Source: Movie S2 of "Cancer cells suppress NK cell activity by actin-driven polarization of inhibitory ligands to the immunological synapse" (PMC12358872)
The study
The authors put human NK cells together with cultured breast cancer cells and examine the actin cytoskeleton and surface molecules of the cancer cell, and the state of the NK cell, where the two touch (the immunological synapse).

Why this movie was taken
It is part of the basic live description of contacts between untreated MDA-MB-231 cancer cells (the targets) and primary NK cells from healthy donors. Targets stably express Emerald-LifeAct, which labels F-actin (green). NK cells are loaded with the dye CMRA (red). SYTOX Blue in the medium marks dead cells (cyan). Targets were seeded on poly-D-lysine-coated slides 5 min before imaging and NK cells were added at the start of recording; confocal microscope, 37 °C. Left panel: the colours over a grey image that looks like transmitted light (not stated). Right panel: the same field, F-actin only, in pseudocolour; the colour scale is not given. No clock or scale bar is visible in the frames supplied, and the frame interval is not stated.

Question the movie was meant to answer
How does F-actin in the target cells behave, where and when, in relation to contact with NK cells, and do the targets survive?

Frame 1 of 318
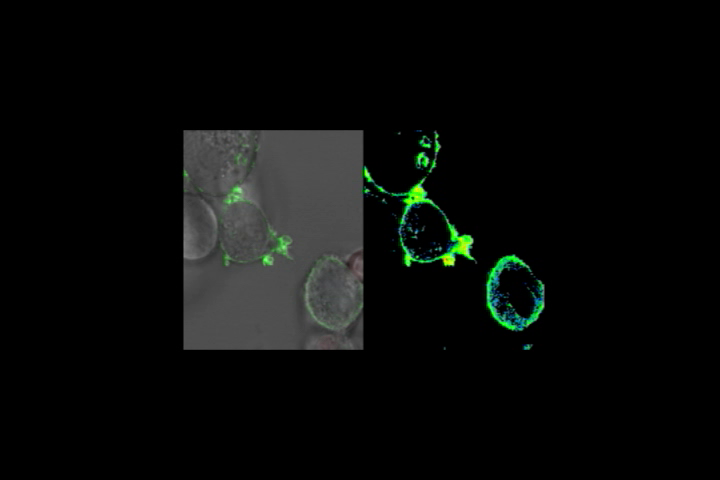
Two cell types are about to meet. The MDA-MB-231 targets carry a cortical F-actin mesh under the membrane, reported by LifeAct, which holds their shape and can be rebuilt within minutes into ruffles, blebs or filopodia. NK cells probe such surfaces and, from other work, form a synapse when activating signals outweigh inhibitory ones; they then release perforin and granzymes toward the target. The movie asks whether the target's own actin responds at that contact, and whether the target survives.

The targets have barely settled: they are still rounded, as expected minutes after seeding, and their F-actin lies mainly in a cortical rim. The central target already concentrates F-actin in knobby protrusions and a thin spike on its free side, and where it meets the larger target above. No CMRA-labelled NK cell touches these places, so dense actin here is probably attachment and spreading activity or target–target contact, and must be discounted later.

The target nearest the NK cells has a more even cortex. A CMRA-positive NK cell already abuts one side of it, and another lies close below, yet F-actin is not visibly enriched at either place. No SYTOX signal appears, so no cell in view shows a permeable membrane.

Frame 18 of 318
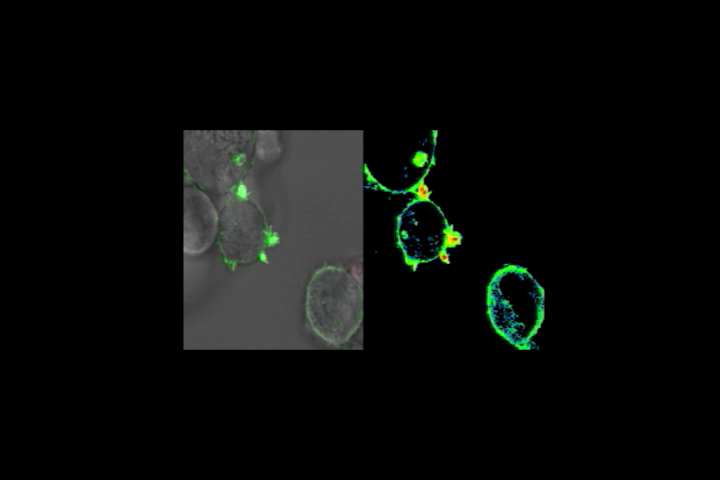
The central target is compacting its protrusions into dense F-actin foci without an NK cell touching it. Early on, its knobby, partly hollow projections and long spike give way to compact clumps with short spikes, and their LifeAct peaks rise and stay high. The F-actin at its junction with the larger target gathers into one focus in the same way. Bleb retraction would fit: actin reassembles under the bulging membrane and myosin II probably pulls it in, although focal drift could contribute. This strengthens the earlier warning that a bright actin patch alone does not mark a synapse.

The target bearing the CMRA-positive NK cell shifts and elongates, while that NK cell stays against its flank. The target's cortex there remains thin and no brighter than elsewhere, so lasting contact has not yet produced visible F-actin accumulation. The second NK cell is no longer visible below. A cell without clear CMRA signal arrives beside the large target; its identity is uncertain. No SYTOX signal appears.

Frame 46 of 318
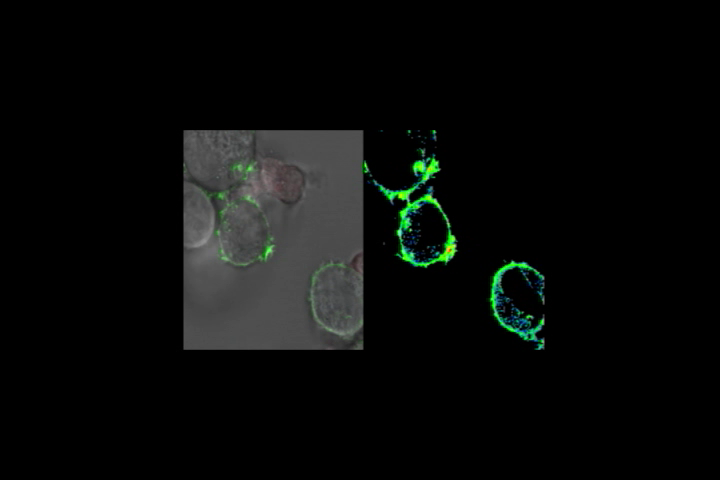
An NK cell is now engaging the large target and pushing into the junction between the two targets. The cell of uncertain identity noted earlier is probably this one, since a CMRA-positive body comes into view in the same place. The large target builds a new F-actin focus on the flank facing it, and the focus spreads toward the junction. This is the first candidate for a contact-linked response, but the focus appears before close apposition is clear, so fine NK protrusions or the target's own ruffling could explain it.

The NK cell then elongates, extending a pale front, probably a lamellipodium, between the targets. The dense actin bridge there thins and breaks up, leaving smaller patches and a fine strand, as if the NK cell were prying the junction apart. The flank focus weakens but persists.

The central target's free-side foci also shrink while its cortex thickens, so actin is redistributing away from contact too. The other NK-bearing target still shows no enrichment, and no SYTOX signal appears.

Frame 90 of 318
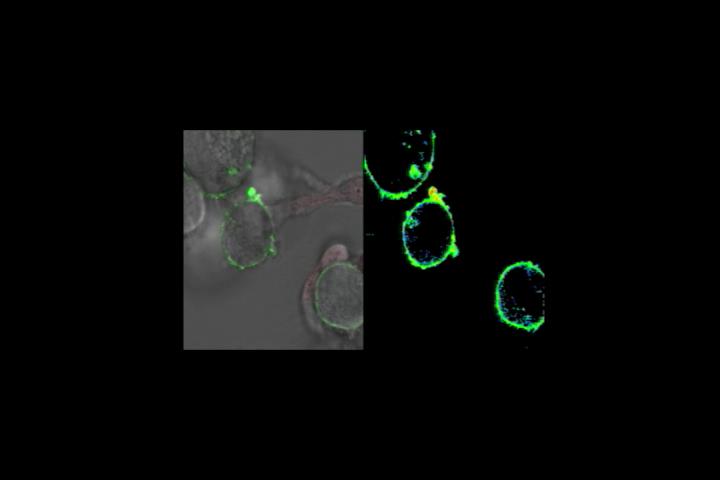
The NK cell at the junction reverses polarity and crawls away, but it stays tethered to the central target. Its broad leading edge forms on the far side and its body moves off, drawing its rear into a long tail, probably because adhesions there have not released. The targets' own actin bridge is lost as they separate.

Where the NK cell had pushed in, the central target builds a stalked F-actin knob that persists. A fine LifeAct-positive spike briefly extends from its base along the tail, so pulling on shared adhesions may help shape it. This is the strongest contact-linked candidate so far, but the tail now meets the flank beside the knob, and similar foci on the free side have come and gone without NK contact.

Another CMRA-positive NK cell reaches the lower-right target and glides closely around its flank with a pale, rounded front. That target's cortex stays thin and even, so extensive contact alone does not trigger visible accumulation. No SYTOX signal appears in any target.

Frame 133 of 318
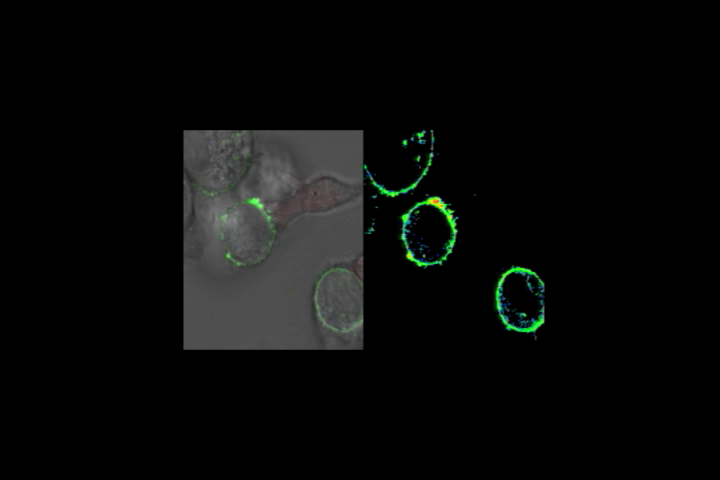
The NK cell re-engages the central target instead of leaving. Its thin tail shortens and thickens into a broad foot against the target's flank, and its body comes back toward the contact, so the attachment held, probably through integrins, and the cell repolarised along it.

The target gathers F-actin at the margins of this contact rather than across it. At the upper margin the stalked knob collapses into a dense cortical patch; at the lower margin a second focus swells as the foot spreads, then fades. The cortex between them mostly stays no brighter than the rest of the rim, and only by the end does it thicken, to roughly twice the typical rim signal, and bear short spikes. This strengthens the contact-linked reading, but a free-side focus also brightens. Fine LifeAct-positive strands appear briefly beside the NK cell, possibly target protrusions or membrane pulled from it.

At the lower-right target, the gliding NK cell withdraws its rounded front and fades to a thin outline along the flank it had climbed. A CMRA-positive body then appears beneath the target and leaves view; it could be this cell backing down or another passing. The cortex stays even, suggesting scanning without a strong actin response. No SYTOX signal appears.

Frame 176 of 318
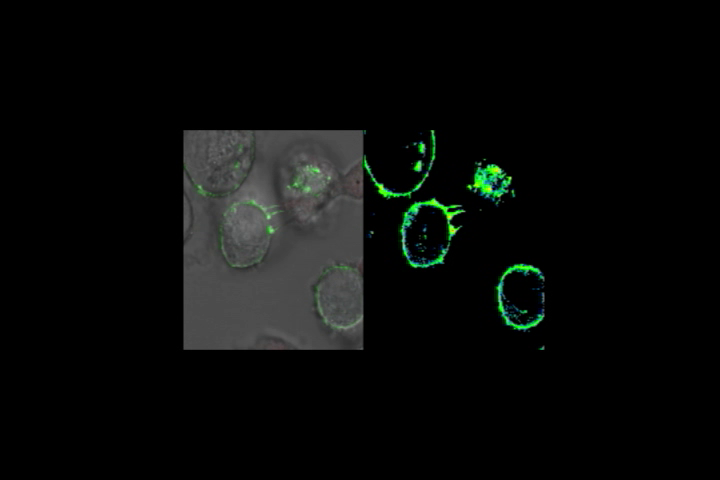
The central target converts its dense cortical patch into actin-rich spikes confined largely to the flank facing the NK cell. The patch thins and several LifeAct-positive spikes emerge, with bright F-actin at some bases, as the NK front first draws back. That front then returns to the spikes before withdrawing again, and the longest thin spike appears during the return, so retreat alone does not explain their length. They could be filopodia that reach for the NK cell, or membrane tethers and retraction fibres pulled out by lasting adhesions. Their repeated formation here, while the upper free-side focus brightens and then fades, strengthens the link to contact, but they join the cells at points rather than forming a broad synaptic plaque.

A pale rounded cell behind the junction now shows growing LifeAct speckles, so it is probably another target whose cortex is entering the focal plane; its brightening need not mean new actin assembly. It may account for some of the stray strands noted earlier along the NK cell. The CMRA-positive cell now overlaps it, perhaps contacting both targets.

The lower-right target's cortex stays fairly even, and no SYTOX signal appears.

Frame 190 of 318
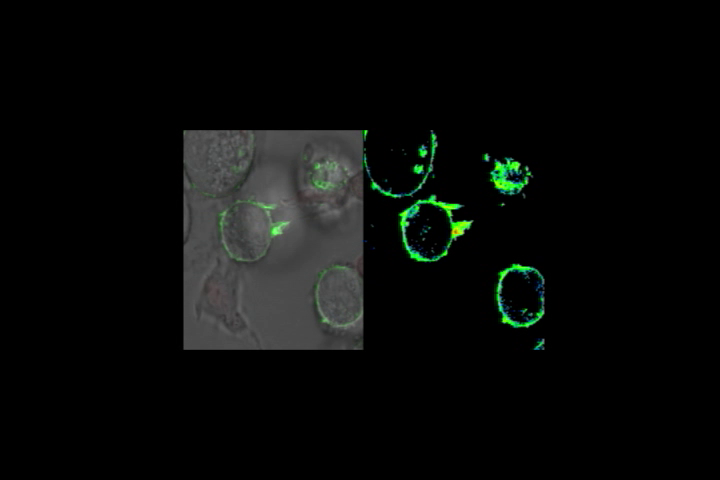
The central target now concentrates its response into one broad protrusion on the flank facing the NK cell. The lower spike first stays thin, then quickly fills into an F-actin-dense wedge with the highest LifeAct signal at its base, while the upper spikes reduce to one that thins and then thickens again. The wedge's width suggests branched or bundled actin assembly rather than a simple membrane tether. It grows as the NK cell's body draws away with the rear target, leaving faint strands across the gap, so tension through retained adhesions could help drive it. The wedge is therefore linked to the NK cell but is not a closely apposed synaptic plaque.

The rear target's F-actin encircles a round void, perhaps a bleb or vacuole, confirming that it is a target; its actin is not clearly concentrated at the overlapping NK cell.

Another CMRA-positive NK cell crawls in from below, its front almost reaching the central target, where the cortex shows no matching enrichment. No SYTOX signal appears.

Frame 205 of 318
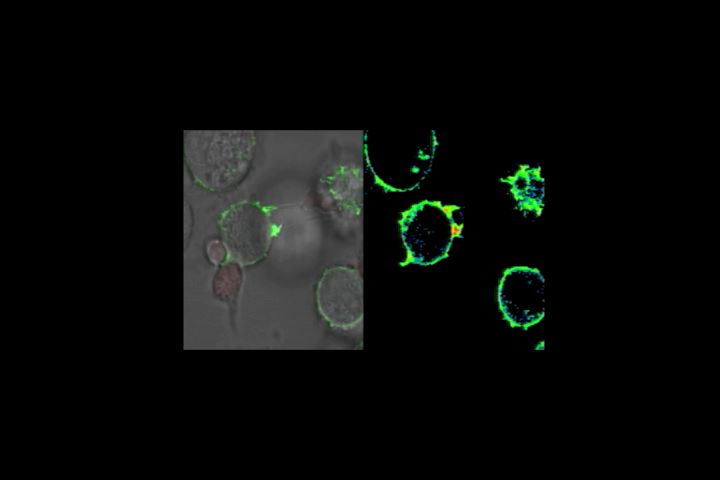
The central target now answers a new NK contact with local F-actin assembly, the clearest contact-linked response so far. The NK cell from below docks on a patch of cortex that was at most slightly thickened before; an F-actin knob rises there as it arrives, brightens, then weakens into a short spike. The NK cell meanwhile rounds up behind the contact and trails a thin tail, probably a uropod, suggesting that it stops crawling to engage. A small, weakly CMRA-positive round body appears beside it, either a lobe of this cell or a second NK cell, and the spike lies in the cleft between them. The actin therefore occupies part of the contact rather than lining it.

On the opposite flank, the wedge shortens into a dense knob and the upper spike's base thickens and brightens. Pale strands still run from this flank toward the CMRA-positive cell beside the rear target, so tension through tethers remains plausible there. No SYTOX signal appears, so the response has not yet been followed by detectable membrane failure.

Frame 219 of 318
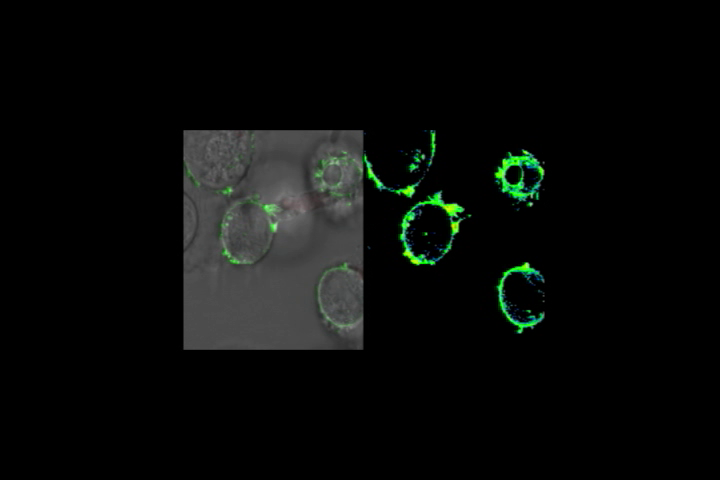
The central target now builds F-actin along its lower NK contact, which revises the earlier view that actin filled only part of it. As the CMRA-positive bodies crowd together, the spike between them brightens, then broadens into a dense band along the apposed flank, consistent with local cortical assembly. The NK cells then disappear from this plane, leaving faint trailing streaks; they may have moved under or over the target. The band does not vanish with them: it dims but spreads to about twice its former arc of cortex, so the enrichment outlasts visible contact at least briefly.

On the opposite flank, the wedge and spike first shrink while a knob grows at the top of the target, away from visible close contact. The NK cell beside the rear target then stretches back across the gap, and two dense foci re-form around its arriving front as the top knob weakens. This repeated pairing strengthens a contact-linked response, though the top knob and a new focus on the large target show that spontaneous remodelling continues. No SYTOX signal appears.

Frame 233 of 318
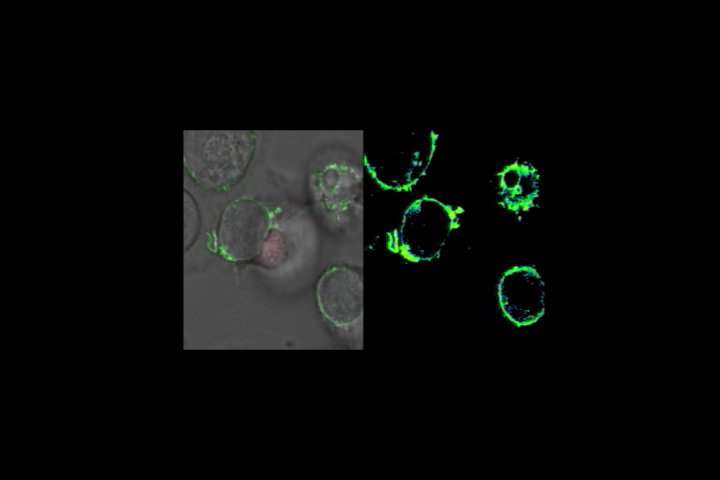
An NK cell now docks tightly on the central target's lower flank, but the target does not line this contact with dense F-actin. A pale outline slides up along the flank, then a rounded CMRA-positive body settles against it with a tail trailing beneath the target. It is probably one of the NK cells lost from the plane earlier. The target flattens there, yet its LifeAct rim stays thin and patchy. The whole rim also dims to about half, so a focal shift may contribute, but the contact is fainter than the rest. Close apposition therefore does not guarantee enrichment.

Dense foci sit just above this new contact, facing the NK cell that bridges to the rear target. They lengthen into paired spikes while that NK front is close, then shorten into knobs as it thins to faint strands; its pulling away does not lengthen them here.

On the other side, the band left where the earlier NK cells had docked stays dense although they are out of view, and a knob beside it opens into a hollow, actin-edged fold, perhaps a ruffle or bleb. This enrichment may be a remnant of that contact rather than wholly spontaneous.

The rear target shows several voids, then fewer; a focal shift may contribute. No SYTOX signal appears.

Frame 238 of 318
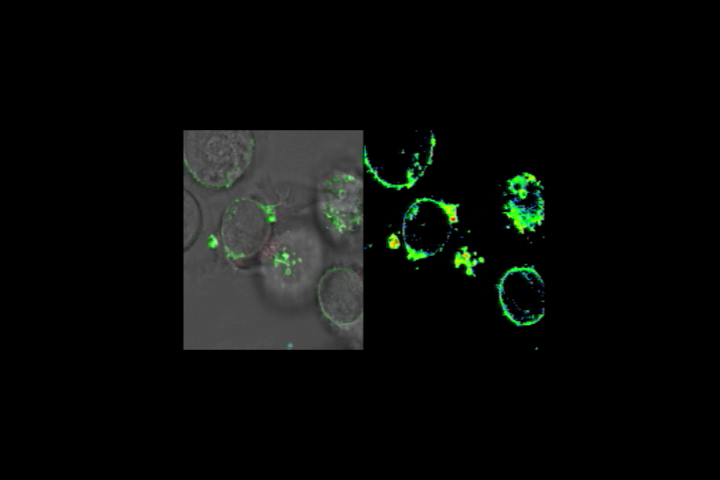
The central target gathers its two NK-facing foci into one broad F-actin wedge, with peak LifeAct at its lower corner. Fine, branching strands and a faint CMRA streak extend from it toward the rear target, so the NK cell is probably still tethered there, and tension on shared adhesions could be bundling the spikes. By contrast, the cortex against the docked NK cell stays thin and patchy, although CMRA has dimmed there, probably as that cell shifts out of plane. The hollow fold on the other side also condenses into a compact clump. No NK cell touches it now, but it lies beside the flank where NK cells docked earlier and its band persists, so it may be left over from that contact.

A cluster of LifeAct-positive knobs and small rings appears beside the docked NK cell, over a pale round body that was already faintly visible. This is probably another target's blebbed surface entering the focal plane, not sudden assembly at a synapse; the rear target's changing voids fit such a shift. One tiny SYTOX spot appears far from the targets, probably debris; no target is SYTOX-positive.

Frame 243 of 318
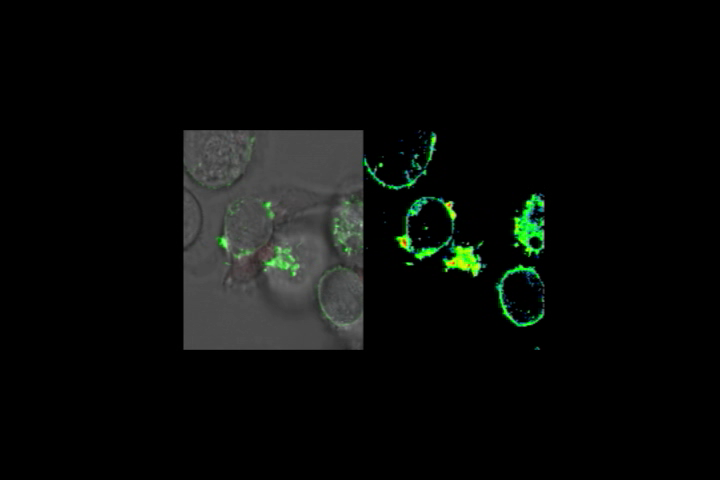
The newly visible lower target now presents a broad F-actin patch beside a CMRA-positive NK lobe. Its separate knobs and rings have merged into a dense, spiky patch, with one of its LifeAct peaks at the edge nearest that lobe. Bleb retraction with cortical reassembly would fit, and the contact may be promoting it. However, most of this target is still out of focus, so more of its surface entering the plane could also enlarge the patch.

The NK material below comes back into view as a larger CMRA-positive body with fine trailing processes, wedged under the central target and touching its neighbour. The central target's lower F-actin band now lies against this body, but part of the band was there before, and the cortex nearer the lobe stays thin.

On its upper flank, the wedge shortens into two cortical knobs as the bridging NK cell reappears and its broad pale front reaches them. Earlier, similar spikes lengthened as this cell returned, so its approach has no consistent effect on their length. The clump on the other side draws in against the cortex, still without an NK cell touching it. No target shows SYTOX.

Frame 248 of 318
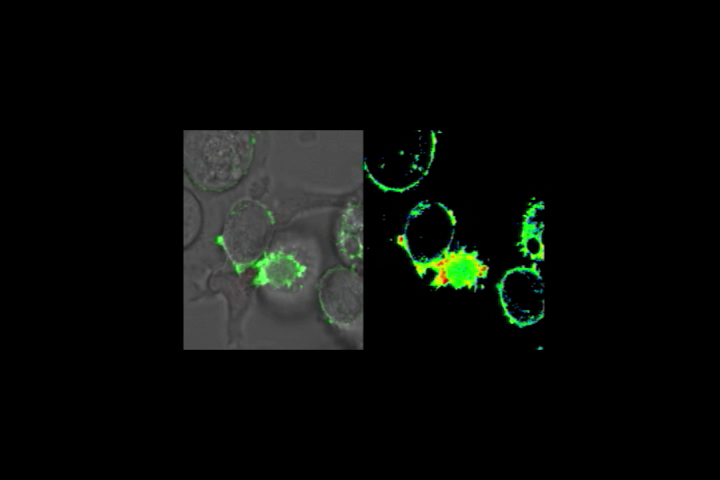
The lower target now concentrates F-actin around the NK lobe wedged between it and the central target. Its patch has widened into a spiky disc with a more even, moderate centre, as expected if the focal plane is entering its rounded cap and showing cortex face-on. That explains much of the growth, but not the strongest LifeAct peaks on the side facing the lobe, where two dense prongs and the bridge between them frame the CMRA-positive material. This supports a contact-linked response, although a smaller peak on the opposite edge lacks visible NK contact, and the bridge may be partly target–target adhesion.

The NK cell spreads and extends a long pale process away from the targets while its lobe stays in the notch, so it is probably anchored there.

The central target's lower band shrinks to a pointed corner joining this bridge, and its upper knobs flatten into thickened cortex beside the bridging NK cell. Its opposite clump shrinks but stays dense without NK contact. No target shows SYTOX.

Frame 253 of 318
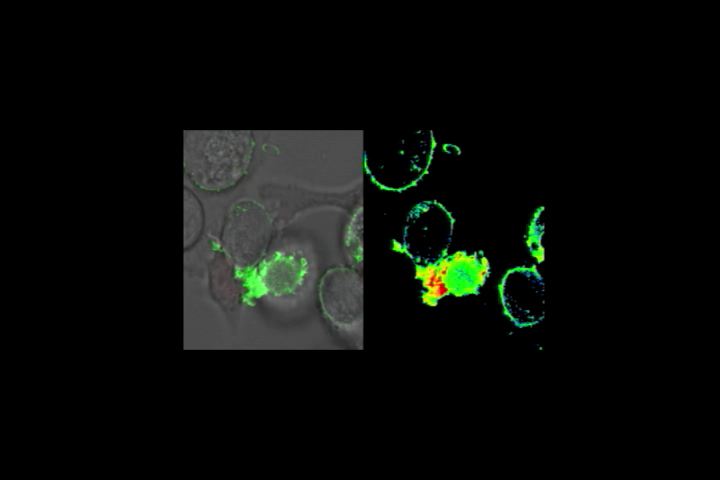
The lower target now polarises its F-actin strongly toward the NK cell. The two prongs that framed the NK lobe fill in to form one broad, dense mass, its highest LifeAct signal near the base, while the peak on the opposite edge weakens. The disc's dimmer centre suggests that the focal plane is passing deeper into the cell, but that alone would not explain this one-sided gain. Local assembly in merging protrusions or ruffles is likely, making this the strongest contact-linked response so far. The NK cell draws in its long process and gathers its CMRA-positive body against the mass, as if it has stopped crawling to engage.

The central target's cortex beside this mass stays thin, so most of the actin probably belongs to its neighbour. Its upper knobs fade although the bridging NK front remains nearby, so enrichment there is transient. The opposite clump extends on a short stalk, now close to the NK body. A free LifeAct-positive loop near the large target may be shed membrane. No target shows SYTOX.

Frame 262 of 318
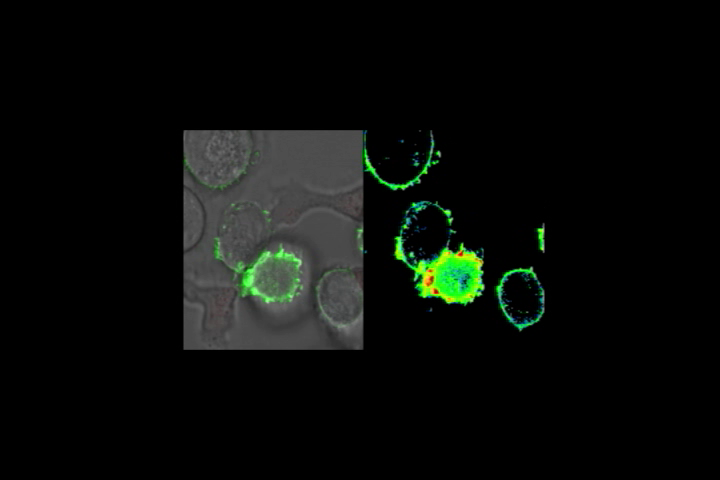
The NK cell is leaving, and the lower target's actin mass collapses back toward its cortex. The NK cell extends a process away from the targets and then moves its CMRA-positive body after it, spreading a broad pale front. The earlier reading that it had stopped crawling to engage now looks premature: the pause was brief. As it pulls off, the target's mass narrows to a forked wedge, then shortens into a dense cortical patch with short spikes, probably by retraction and actin disassembly. LifeAct peaks persist on this side, so enrichment outlasts close contact, but a new peak on the target's upper rim lacks visible NK contact. Its dimmer centre and clearer rim fit a focal plane passing deeper into the cell.

The central target's stalked clump flattens into a spiky cortical band. Small knobs appear on its flank near the bridging NK cell's front, without dense accumulation. The supposedly free loop now lies against the large target, so it may be an attached membrane fold. No target shows SYTOX.

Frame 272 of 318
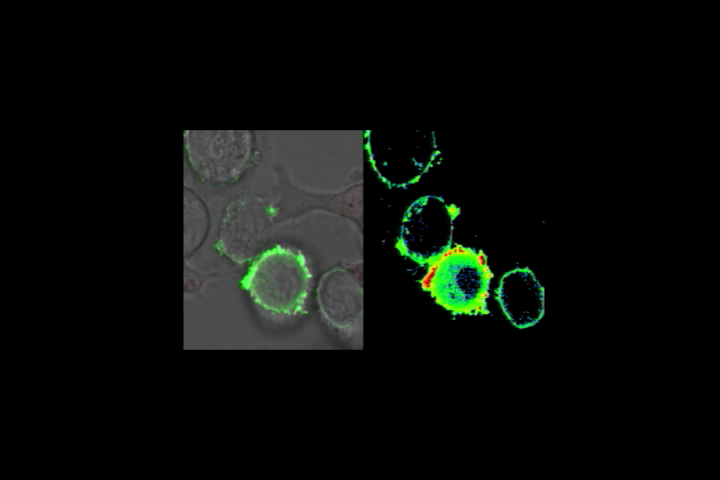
The departing NK cell stays tethered as it crawls away, so the release noted earlier is incomplete. Its CMRA-positive body moves well clear of the targets, drawing out a thin tail that still reaches toward the lower target's flank; faint LifeAct streaks beside the tail could be pulled target membrane. The lower target's F-actin first gathers into a compact knob, then flattens into a dense band along this flank, probably as the protrusion is drawn into the cortex. Enrichment therefore outlasts the broad contact, although the tail may keep stimulating or pulling it. The target's wider outline and sharper dark interior, perhaps the nucleus, fit a deeper focal plane, but new peaks on its upper and far rims show that enrichment is no longer confined to the NK side.

The central target's small knobs merge into one spiky knob on its shoulder, where the bridging NK cell's pale front still spreads against it while the CMRA-positive material draws back out of that front. The cortex below thins, so the response is a single focus within a broader contact; a local adhesion or tether could explain it. The opposite clump extends, then shortens. No target shows SYTOX.

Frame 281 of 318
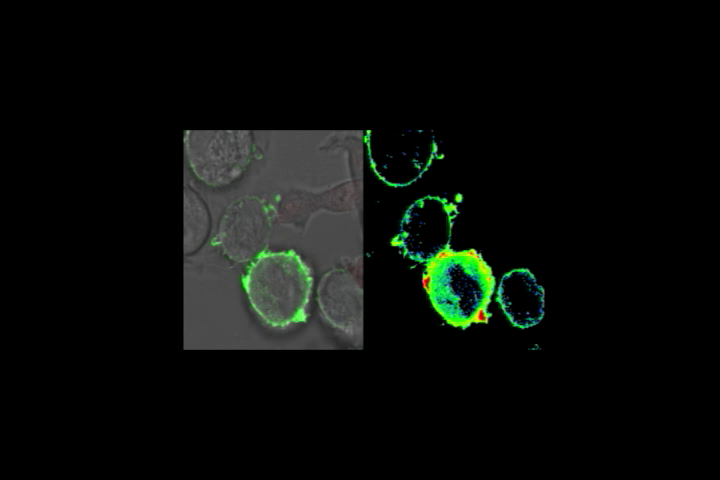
The lower target's F-actin is losing its bias toward the departed NK cell. That NK cell's body moves out of view, leaving only faint traces of its tail, and the dense band on the facing flank contracts to a small cortical patch. Meanwhile a new focus builds at the opposite lower corner and compacts into a pointed knob without visible NK contact. Loss of the contact or tether probably lets the old enrichment disassemble, while the new focus looks like spontaneous protrusion or spreading. The target's outline and dark interior also lengthen, through spreading or a deeper focal plane.

The bridging NK cell moves its CMRA-positive body into its front and broadens against the central target. The target's knob first forks into a thin stalk with a rounded tip; the tip then appears separate, pinched off or joined out of plane, leaving small spiky knobs. The cortex below gains only slight thickening, so a broader contact again fails to produce a dense F-actin plaque. The opposite clump thins, then reopens as a small loop. No target shows SYTOX.

